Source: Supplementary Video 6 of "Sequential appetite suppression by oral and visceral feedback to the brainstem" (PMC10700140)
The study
The authors record and manipulate two cell types, PRLH and GCG neurons, in the caudal nucleus of the solitary tract (cNTS) of awake mice, to ask how signals produced during eating are represented there and how they affect feeding.

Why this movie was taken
It is one of three microendoscope clips made with the mouse freely moving, head-fixed, or head-fixed and restrained; this is the last (label in frame). The head is held by a head bar and the body is placed in a 50 ml tube with padding. Prlh-Cre mice carry the calcium sensor GCaMP6s in PRLH neurons (brighter when calcium rises), imaged through an implanted 0.5 mm wide GRIN lens. Single greyscale panel. Videos were acquired at 20 Hz; playback speed, the processing applied to this clip, and whether the mouse receives any stimulus are not stated. No clock or scale bar is visible in the frames supplied.

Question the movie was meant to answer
In this holding configuration, how does the image behave over time, in position and in the brightness of individual cells?

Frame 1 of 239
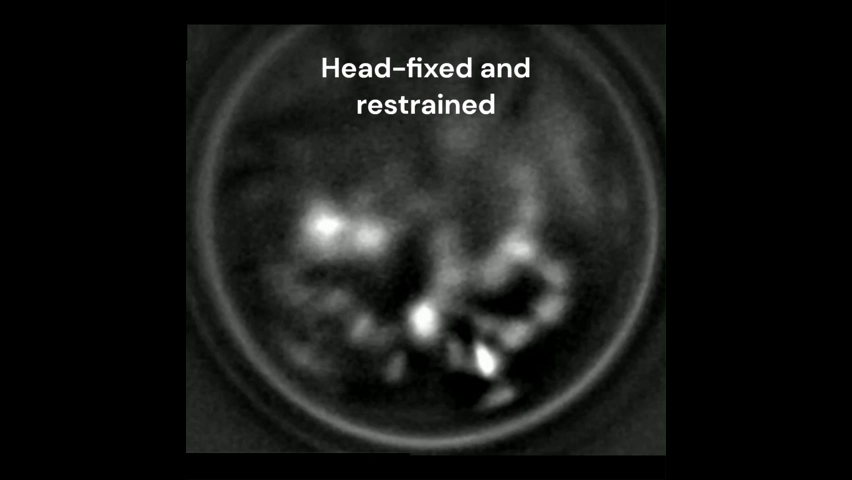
PRLH neurons of the caudal nucleus of the solitary tract sit in the dorsal medulla, where vagal sensory fibres deliver signals from the gut and other viscera. In other work, these neurons are mostly excitatory, and stimulating them reduces feeding. When such a neuron fires, calcium enters through voltage-gated channels and GCaMP6s brightens, rising over a few hundred milliseconds and fading over a second or more, so spike bursts appear as slow swells confined to one cell. The hindbrain also shifts against the skull as the neck and trunk bend, the animal swallows, or it breathes. Holding both head and body should limit the postural part of that motion, and the clip tests whether each soma stays put so that its brightness can be read as activity.

At this moment the labelled population is unevenly bright: a neighbouring pair, one rounded soma and one elongated soma stand out, while dimmer, probably deeper or quieter, cells lie around them and form an arc around a dark gap, perhaps a vessel or unlabelled tissue. The bright cells may be active, or simply hold more sensor or lie in better focus; one frame cannot separate these. The dark surrounds could also reflect background filtering.

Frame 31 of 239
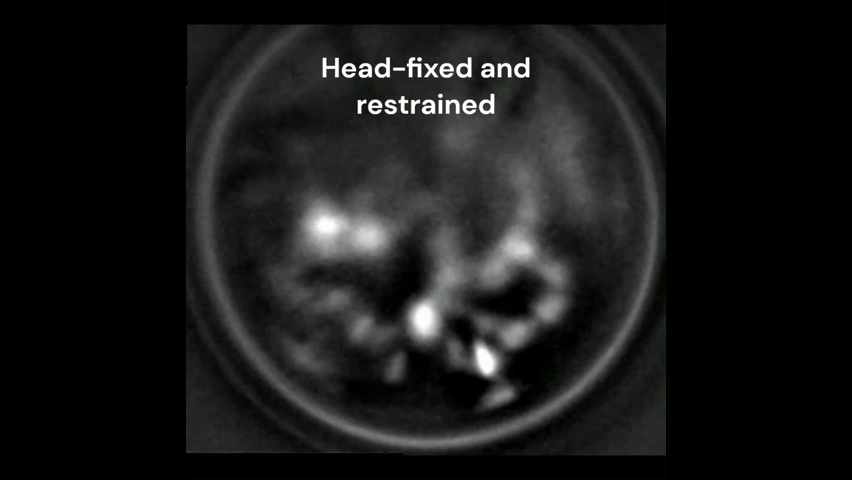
One PRLH neuron has a small calcium transient while its neighbours stay quiet. The wedge-shaped soma between the elongated soma and the lens edge brightens by about 12–15% between frames 5 and 13 and has begun to fade by frame 31. Only about one movie frame in three carries a new image, so if each is a 20 Hz sample, the rise takes about 0.2 s and this interval about 0.5 s. That speed fits GCaMP6s after one or a few spikes; in sensory neurons a single spike gives a rise of about 200 ms and a decay constant near 700 ms [PMC5898788]. A confined change, with no matching rise in the lens rim or in the adjacent elongated soma, argues against a focus or illumination shift.

The other cells hold nearly constant brightness. The pair, the rounded soma and the arc keep their spacing to each other and to the rim within about a tenth of a micrometre to a few tenths, if the rim spans 0.5 mm. Steady brightness does not prove silence, since steady firing can hold GCaMP6s at a plateau.

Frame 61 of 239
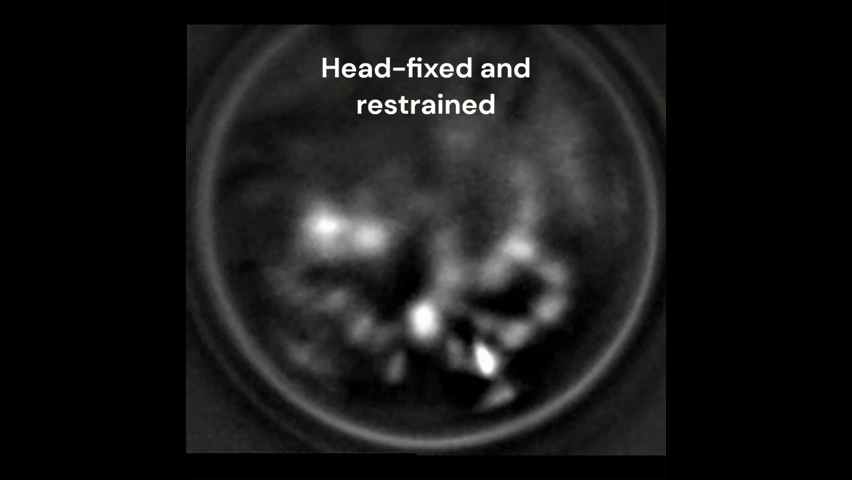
The wedge-shaped PRLH neuron continues to lose the signal from its brief calcium transient, as expected once firing stops and calcium is cleared. About half the rise is gone by frame 55, roughly 0.6–0.7 s after its peak if each new image is a 20 Hz sample, which is in the range of GCaMP6s decay. A second small change runs the other way: the small dim soma beside the rounded soma, toward the lens edge, begins to brighten, by about 4% over its starting level at frame 61. The left member of the pair fades by about 3%. Cells changing in different directions cannot share one illumination or focus change, so individual calcium levels probably differ, although background filtering can bend such small signals. The rounded and elongated somata stay steady, with clipped cores that could hide small rises.

The medulla stays in place. The cells and the lens rim keep their relative positions to within about half a micrometre, so no posture-sized pull on the hindbrain is visible.

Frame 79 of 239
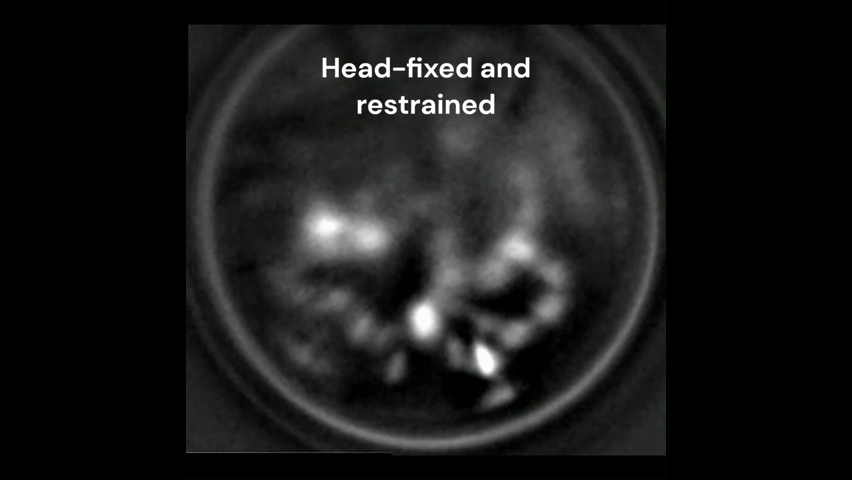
Two PRLH neurons drift in opposite directions while the medulla stays almost still. The small dim soma beside the rounded soma reaches about 7% above its starting level near frames 65–73, while the arc cell nearest the elongated soma falls by about 6% over the interval. The lens rim and the rounded and elongated somata barely change, so a shared optical cause is unlikely; modest, cell-specific changes in firing are the likelier reading. Neither is large enough to count as a strong burst.

The position of the cells relative to each other changes only as a slow creep of well under a micrometre, so residual pulsation from breathing or blood flow is far smaller than a cell body and brightness at a given spot should still come from the same cell.

The image margin has small steps that shift between frames, suggesting piecewise motion correction, which could steady cells and rim separately. The stability seen here may thus owe something to processing as well as restraint.

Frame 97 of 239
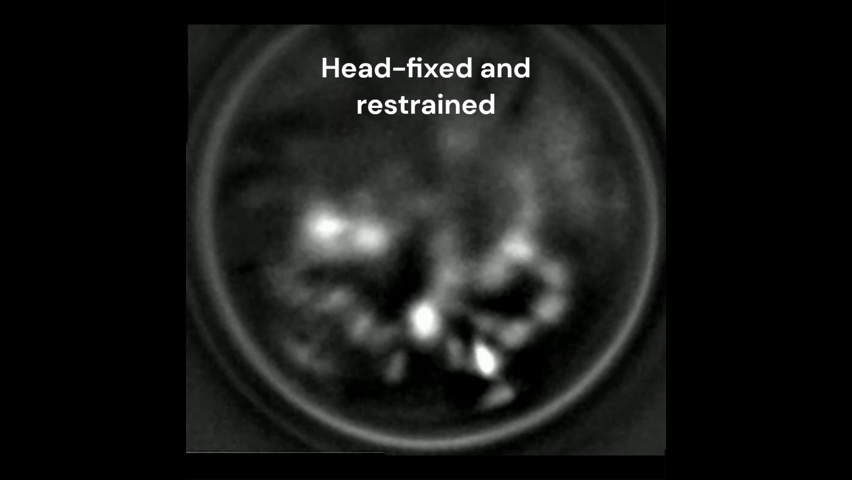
Much of the PRLH population brightens together between about frames 79 and 97. The rounded and elongated somata broaden by roughly a tenth in bright-core area, the right member of the pair rises about 4%, and the dim cell just below the pair rises about 7%. The unlabelled lens rim brightens by about 4% at the same time, and it holds no neurons to drive it. Part of the shared step is therefore probably optical, such as a minute change in focus, light or processing, and the fuller rounded soma need not mean more calcium. The dim cell below the pair gains more than the rim, so a small calcium rise there is plausible but not separated from the optical step.

Other cells do not follow. The small dim soma beside the rounded soma falls from its earlier peak by about 6%, which fits GCaMP6s fading as firing eases. The cells keep their places throughout, so this is a change in brightness and not a slide of tissue under the lens.

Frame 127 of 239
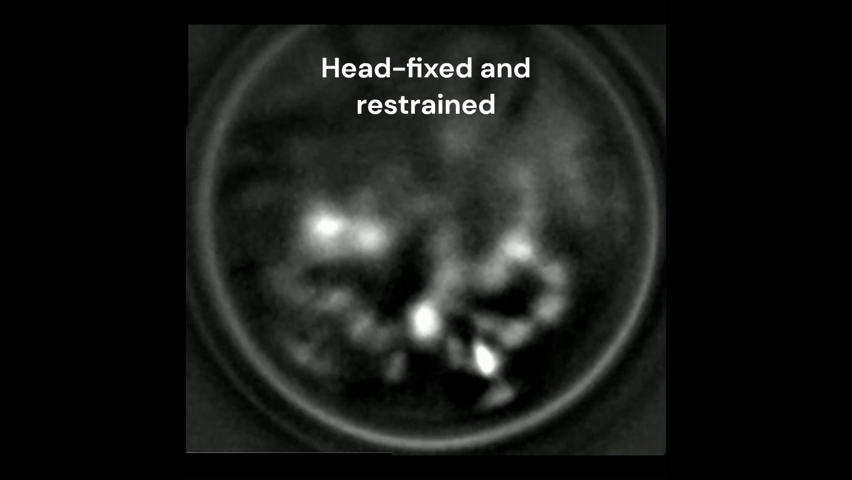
The PRLH neurons settle at the brighter level reached just before, and the medulla shows no slide beneath the lens. The rim stays bright too, so the shared part of that level still looks optical. Against this steady rim, the top of the arc gains about 4%, the dim cell below the pair climbs to nearly 20% above its starting level, and the left member of the pair recovers about 2%. Because these gains are unequal and slower than the common step, they probably include small calcium rises in those cells, from a few extra spikes or a slightly higher tonic rate. They are too gradual to be single bursts. The wedge-shaped soma is back at its starting brightness, so its early transient is complete.

The candidate rise in the rounded soma gains no support here: its core holds the size it had at frame 97. The cells keep their outlines, with no shared blurring as expected from a large movement in depth, a motion that in-plane correction could not undo. A very small focus change is not excluded.

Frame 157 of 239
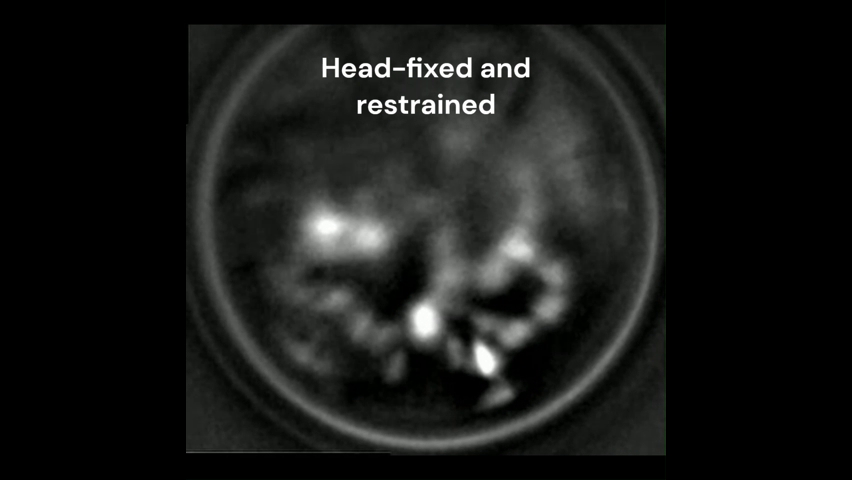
Individual PRLH neurons diverge while the lens rim stays at a steady brightness, so these differences are more likely cellular than optical. The small dim soma beside the rounded soma fades by about 7%, to some 9% below where it began. The arc cell nearest the elongated soma instead recovers about 5% from its earlier dip. The rounded soma's core becomes about 6% larger without the rim brightening, a better candidate for a small sustained GCaMP6s rise than before, but the core is clipped at white and a small brightness change exaggerates its edge. The dim cell below the pair holds the highest level it reaches, about 20% over its start.

If each new image is a 20 Hz sample, about 2.6 s have passed. Decay of one earlier burst could spread over part of that time, so it does not alone explain the bright somata, which hold their brightness; high sensor content, better focus or sustained firing fits better. The population shows no shared dimming from bleaching or blood volume. The cells stay in place.

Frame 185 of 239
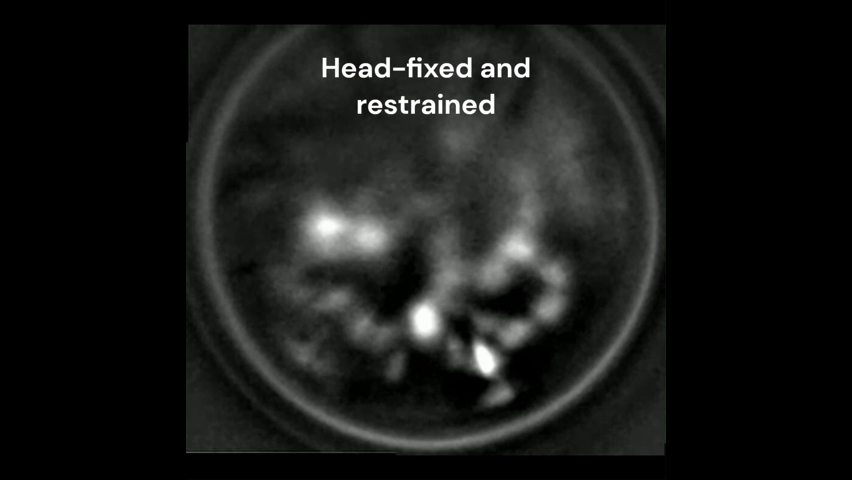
The brightest phase of the PRLH population begins to ease. The pair, the dim cell below it and the arc cell nearest the elongated soma each lose about 2–5%, and the dim column above the rounded soma dips by a similar amount. The lens rim also falls slightly, by about 2%, so part of the fall is shared and probably optical; the rest would fit calcium drifting down in some cells. The rounded and elongated somata hold almost steady. The dim arc cells, which are not clipped, show no large swell, so a strong burst is unlikely to have been missed there, though isolated spikes could still be lost in the out-of-focus haze.

The mouse is probably not yet drinking. A companion clip of the same cells begins with this clip's final stretch and labels Ensure consumption only later, and there many of these cells brighten far more; the dim cell below the pair gains about half. The small swings seen here are therefore the resting range before a meal stimulus. The medulla keeps its place beneath the lens.

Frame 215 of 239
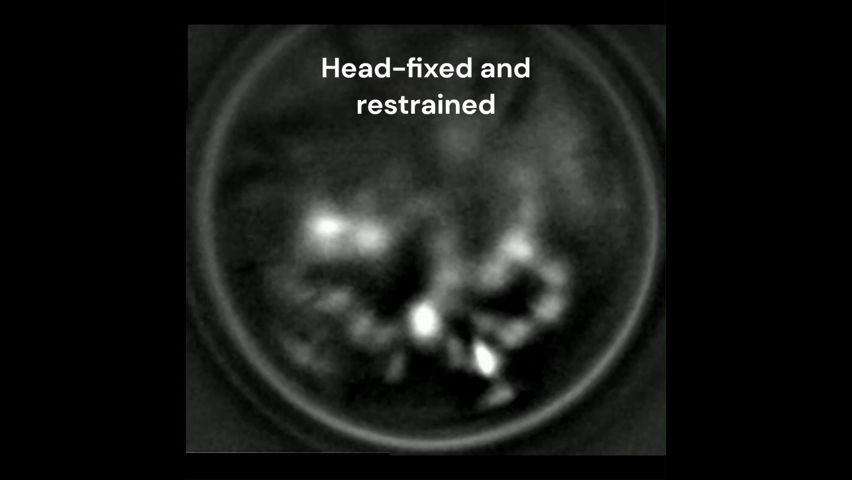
The PRLH neurons drift lower with only small individual differences, and the medulla shows no slide. The right member of the pair and the arc cell nearest the elongated soma each lose another few per cent, while the small dim soma beside the rounded soma stays about 12% below its starting brightness. The lens rim dips and recovers by 1–3%, so changes of that size in the cells cannot be read as calcium. The rounded soma's core holds nearly the same size, which gives no new evidence for a rise. The dim soma's low level exceeds the rim's swing and is opposite to the rim's long-term rise, so falling calcium there remains a fair reading.

If each new image is a 20 Hz sample, about 3.6 s have passed. An awake mouse typically takes several breaths each second, so the brainstem has probably gone through several breathing cycles, yet image-to-image displacement stays around a tenth of a micrometre or less. Respiratory motion left after restraint and correction is therefore very small.

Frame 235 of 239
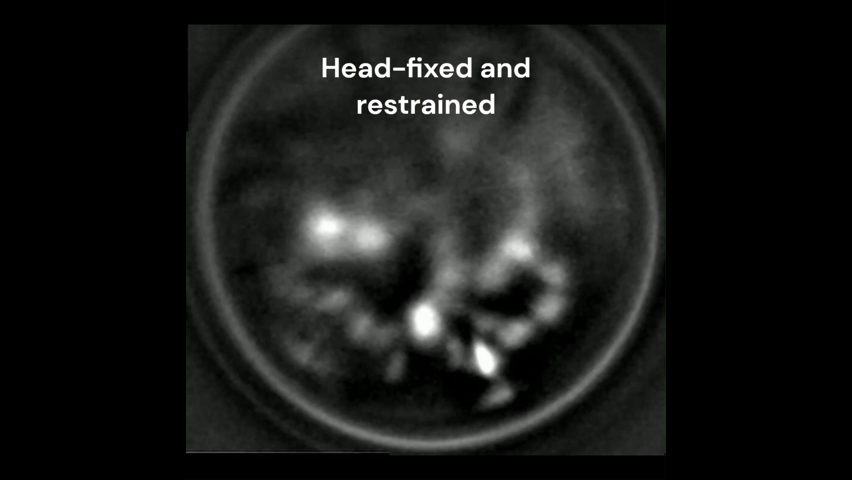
Several PRLH neurons brighten again as the clip ends. The rounded soma's core expands by about 6%, the top of the arc gains about 2–3%, and the arc cell nearest the elongated soma recovers about 5%. The lens rim brightens by about 2% over the same stretch, so the rounded soma's change is again probably part optical; the larger recovery of the one arc cell is a better candidate for calcium. The pair stays low, the dim soma beside the rounded soma remains about 12% below its start, and the dim cell below the pair stays about 18% above its start.

Each soma still stays in one place, so a brightness change at that spot can be assigned to that cell. The clearest example is the early rise and fall of the wedge-shaped soma. The population is otherwise in a quiet baseline state with small, unsynchronised swings. How much of the stability comes from body restraint rather than motion correction is not settled: the freely moving and head-fixed clips show clear displacement, but they lack the stepped margins that suggest correction here.

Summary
PRLH neurons in the caudal nucleus of the solitary tract receive visceral signals through vagal fibres. Activating them suppresses feeding, an acute effect that depends on their glutamate release [PMC11773474]. Firing admits calcium, which brightens GCaMP6s. Neck and trunk movements can also shift the hindbrain beneath the skull, so restraint should help keep each cell in place.

The cells stay in place from first frame to last, to well under a micrometre for most of the field if the rim spans 0.5 mm. Their brightness is not constant. A wedge-shaped soma beside the elongated one rises by 12–15% over frames 5–13 and loses half of that by about frame 55. Only about one movie frame in three is a new image; if each is a 20 Hz sample, the clip lasts about 4 s, the rise 0.2 s and the half-decay 0.6–0.7 s, which suits GCaMP6s. Other cells change more slowly and in different directions. A step near frames 79–97 brightens many cells and also the unlabelled lens rim, so it is probably partly optical. A companion clip of the same cells opens with the final part of this one and labels Ensure consumption only afterwards, so at least this final part precedes that drinking bout.

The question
The movie largely answers this. In position, the somata keep their spacing and their place beneath the lens, with a slow local creep below about a micrometre and image-to-image movement near a tenth of a micrometre. In the head-fixed clip the cells shift by several micrometres at times, and in the freely moving clip by tens of micrometres with changes of focus. In brightness, single cells can be followed: the wedge-shaped soma gives a small, confined transient, and a few dim cells drift by 10–20%. The larger response to Ensure in the companion clip shows that these cells can brighten far more. Stepped margins suggest piecewise motion correction here, while the other two holding clips have straight margins, so the three may not have been processed alike and restraint cannot be credited alone.

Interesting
1. The wedge-shaped soma's early rise and fall is confined to one cell, with no matching change in the rim or its neighbour. It probably reports one or a few spikes at rest. Confidence is moderate, since there is one event close to the start of the clip. Unprocessed traces over a longer baseline would show whether it recurs.

2. Two dim cells drift apart: the small soma beside the rounded soma gains about 7% by frame 70 and ends 12% below its start, while the cell just below the pair ends about 18% above. This could mean opposite shifts in tonic firing, small depth changes or background filtering. Confidence is low to moderate. Raw traces with a calcium-insensitive red marker would separate these.

3. The rounded soma's core grows by about a quarter from start to end, but much of this comes in steps when the rim also brightens by a few per cent. Optical change with edge clipping explains much of it. A small calcium rise remains possible at frames 127–157, when the rim is steady. Unclipped fluorescence would test it.

4. The pair looks broad and soft while the elongated soma is sharper. If the rim spans about 0.5 mm in tissue, the left member of the pair is some 45–50 µm across and the elongated soma nearer 25–35 µm, all larger than a typical soma here. Each may be an out-of-focus cell or several merged cells, and clipping adds to the width. Confidence is moderate, since lens magnification is unknown. Two-photon imaging through the lens, or histology, would resolve them.

